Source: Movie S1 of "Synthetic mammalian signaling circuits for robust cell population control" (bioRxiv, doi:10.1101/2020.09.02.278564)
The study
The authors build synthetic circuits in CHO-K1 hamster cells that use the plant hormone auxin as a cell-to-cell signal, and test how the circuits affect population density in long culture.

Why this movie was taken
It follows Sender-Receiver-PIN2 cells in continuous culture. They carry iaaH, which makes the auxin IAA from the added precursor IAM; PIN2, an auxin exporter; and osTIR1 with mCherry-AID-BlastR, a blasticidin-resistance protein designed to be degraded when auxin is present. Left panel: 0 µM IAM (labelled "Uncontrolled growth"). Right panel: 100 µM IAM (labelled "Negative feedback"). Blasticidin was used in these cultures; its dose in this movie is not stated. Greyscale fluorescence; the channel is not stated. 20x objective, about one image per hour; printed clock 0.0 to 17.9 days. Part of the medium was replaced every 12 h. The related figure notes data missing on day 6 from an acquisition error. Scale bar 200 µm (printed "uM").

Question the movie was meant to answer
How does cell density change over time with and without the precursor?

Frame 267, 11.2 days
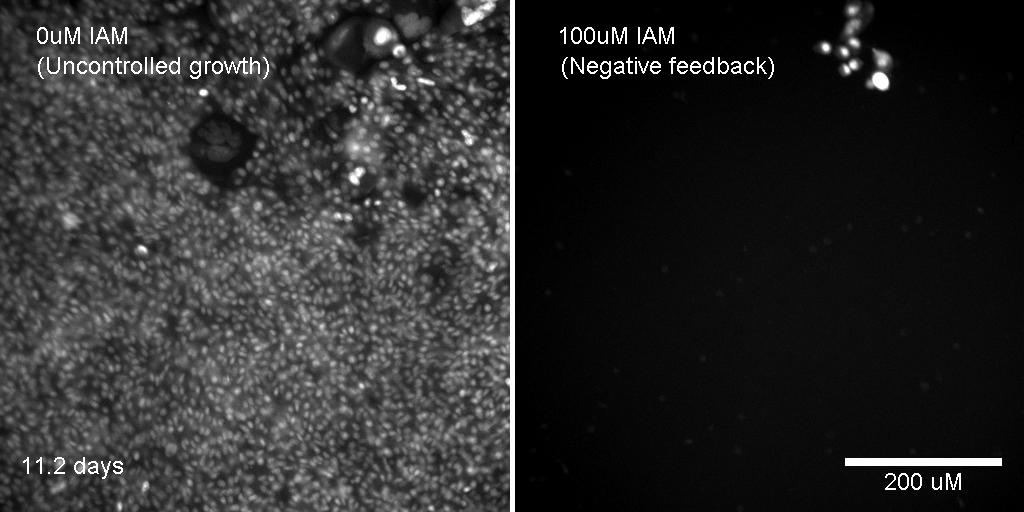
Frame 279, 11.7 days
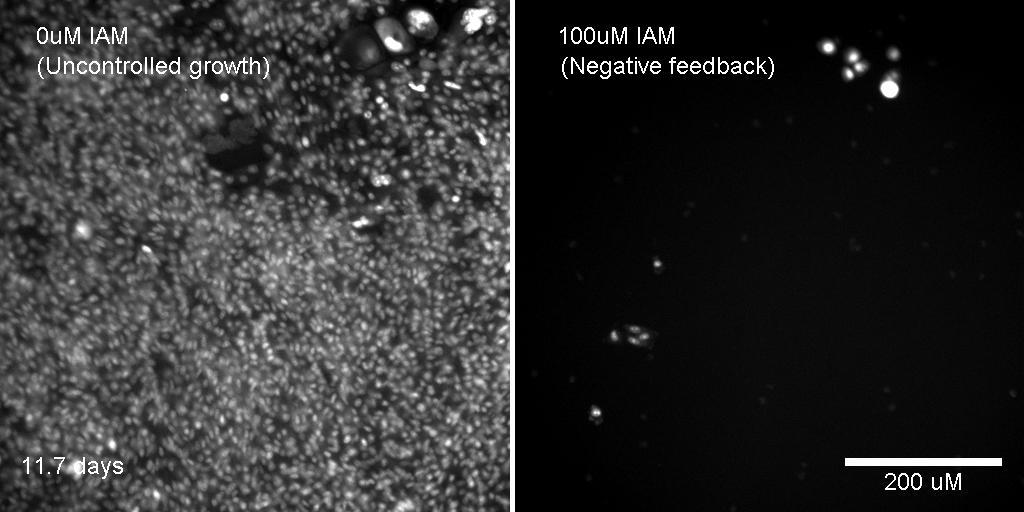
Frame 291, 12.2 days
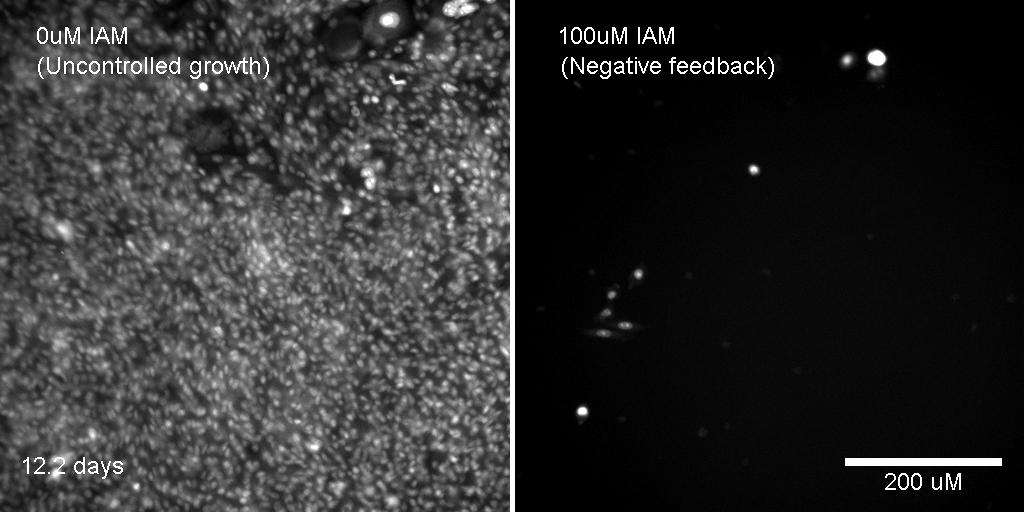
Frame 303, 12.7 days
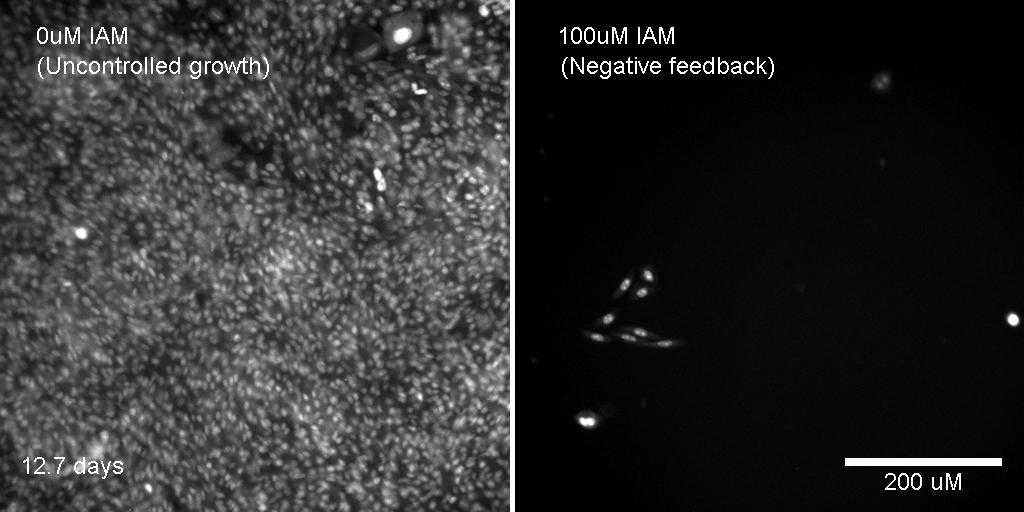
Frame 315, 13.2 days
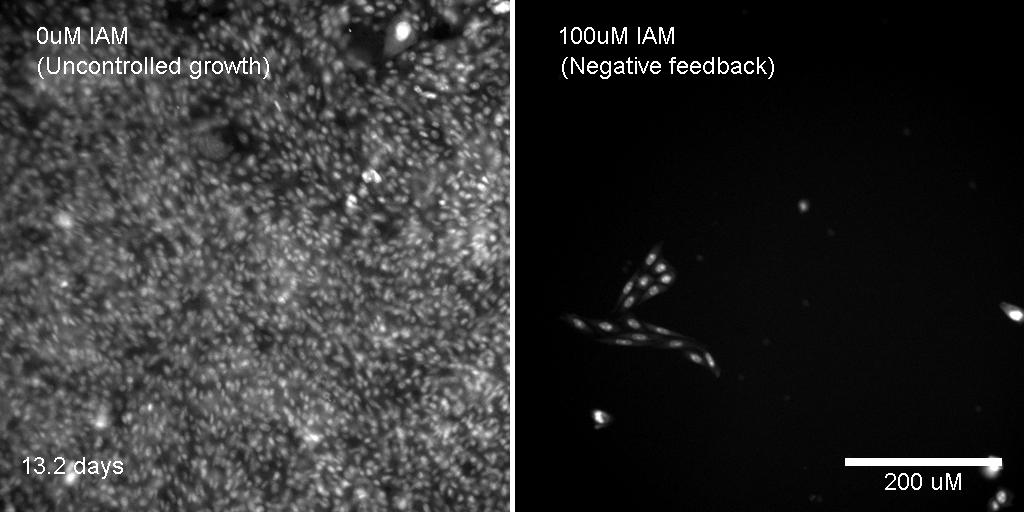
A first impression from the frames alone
Cells sharing one bath take opposite fates: old survivors stall and die while newcomers cycle. Seen: the upper cluster stays near ten nuclei from about 9.6 to 11.2 days, rounds, brightens and is gone by 13.2. Over the last two of those days, cells that settled at 11.2 days divide near 11.4, again by 12.3 and again near 12.9. Inference: if PIN2-exported IAA is a well-mixed pool, both groups meet similar auxin and blasticidin, so the pool alone cannot explain the split. It needs a difference carried by the cells: earlier blasticidin damage, a different BlastR, osTIR1 or PIN2 level, or a resistant genotype. This bears on whether recovery is the feedback relaxing or selection.

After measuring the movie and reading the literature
Neighbouring resettled cells divide or stall and die
After the culture collapsed, two cells that settled at the same medium change about 0.2 mm apart met opposite fates, one dividing and one swelling and dying, but this is a single pair, later settlers did better overall, and a fast/slow split was already visible in the first days without the auxin precursor.

The cause could not be tested: genotype, BlastR level, auxin concentration and the cells' earlier history are not in the movie. What can be checked is who arrived, when, and what they did.

The split is real, but its labels need changing. In the precursor-treated well an upper cluster stalls at about ten nuclei and disappears piecemeal between days 11.7 and 13.2, while a colony about 460 um away goes from two cells at frame 268 to four at 275, eight by 294 and a third round by 308, plus a joiner's progeny.

The cluster is not an old survivor. It is absent at frame 195 and appears as three or four cells at 196, just after a medium change, then divides to about 10-12 nuclei by 232 before stalling. Twelve of twelve isolated objects detected as new in the field interior between 196 and 345 came at medium changes, and image shifts are too small to account for them. Methods explain this: old medium is returned with about 30% fresh, and only Movie S3 had floating cells spun out.

'Newcomers cycle' is too broad. Of four settlers at frames 268-290, two multiplied and two failed. The best control is one pair that settled at frame 279 about 205 um apart: one divided at 293; the other swelled, seemed to fail at division, and was gone by 352. That argues against bath composition alone, but it is one pair and chance or handling damage could explain it.

Several measurements go the other way. Early settlers all failed (0 of 3), middle ones were split (2 of 4), and at least 3 of 6 late ones gained nuclei. A bath becoming milder, or growing numbers of escape cells, predicts that trend. Stalled cells here have large bright nuclei, yet a large-celled group without precursor kept multiplying, and slow and fast groups there differ little in nuclear area.

A fast/slow split also precedes collapse: by frame 72, one two-cell group reached 36-42 nuclei and another 6-8 without precursor. So the split does not by itself show selection. Movie S2 shows a similar pair, in another line.

The paper supplies population evidence: end-point cells have reduced auxin response, and three lines carry AID variants. It offers both feedback and cheaters for regrowth, and prints this field in Fig 4B. Fig S5, a different line's replicate, was not opened.

Verdict: a cell-carried difference on top of a changing bath, about 60%; escape mutants as these cyclers, about even. It is an ordinary instance of known variable killing. The practical note is that regrowth in this field was seeded by cells moved at medium changes.

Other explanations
These overlap, so probabilities do not sum to 1; all are untested as causes.
A. Selection: cyclers are AID/osTIR1-type escape mutants, stalled cells parental. About 0.45. For: Fig 4E, S3C, Table S1; late settlers did better. Against: a split exists at days 0-3.5 and without IAM.
B. Accumulated blasticidin damage, differing between cells. About 0.3. For: the cluster and the lone cell enlarge, fail to divide and die late. Against 'earlier arrival means more exposure': all cells were presumably in this well throughout, and two same-frame settlers diverged.
C. Pre-existing slow or large state unrelated to auxin. About 0.3. For: slow groups at days 0-3.5 in both arms. Against: slow pre-collapse groups were not seen to die in the frames viewed; in 0 IAM slow and fast median areas were close (86-113 against 77-84 um2 at frames 48-72); ploidy not measured.
D. Relaxation: auxin dilutes (about 0.7 per change; seven changes give about 0.08 if production is nil). About 0.25 as sufficient. For: 0 of 3, then 2 of 4, then at least 3 of 6 settlers multiplied. Against: the same-frame pair (n=1) and the cluster's growth before its stall.
E. Local auxin or density effect. About 0.05: a lone single cell also failed.
F. Stage shift, focus or spliced frames. About 0.03 for the split. Losses at 279 and 290 may be partly wash-off or cropping at the top edge.
G. Carry-over from another well. About 0.03; not testable.
H. Chance damage to single cells during handling. About 0.2 for the lone cell.

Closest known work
Nearest opened: source preprint 10.1101/2020.09.02.278564. Same culture, escape by reduced auxin response; it measures populations and end-point cells, not neighbouring cells' fates.
PMC6303304 (opened, passages): isogenic leukaemia cells under vincristine or daunorubicin vary in time to death, with sister cells correlated. Same: variable, lineage-linked fate in a shared drug. Differs: other cells and drugs, no feedback circuit, about 40 h.
Left as new: only the description that, in this one field, settlers at medium changes had mixed fates (one same-frame pair) and seeded the regrowth.
Not opened, abstract only: PMC6428895 (fractional killing by TRAIL), PMC4557116 (slow-growing isogenic cells), PMC2793030 (expression heterogeneity within a CHO clone).
Searches for the published version or the same result in a population-control circuit returned none.

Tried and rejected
Stage shift as source of newcomers: rejected, reliable shifts at most about 47 px while founders land mid-field; some right-panel estimates in near-empty frames failed (error 1.0) and the left panel was used. 'Old survivors': rejected, cluster absent at 195. 'All newcomers cycle': rejected, 2 of 4 settlers of frames 268-290 failed. Automated counts in large lobed nuclei oversplit (17 peaks at frame 72 in a check, 10 objects in a check, about 5-6 by eye), and the 0 IAM slow group's 16 at frame 84 includes neighbouring cells, so frame 72 is used. Brightness as BlastR level: not used, channel unstated and pixels saturated. A general link of large nuclei with stalling: not kept, the large-celled 0 IAM group multiplied. Movie S3 for single cells: too coarse.

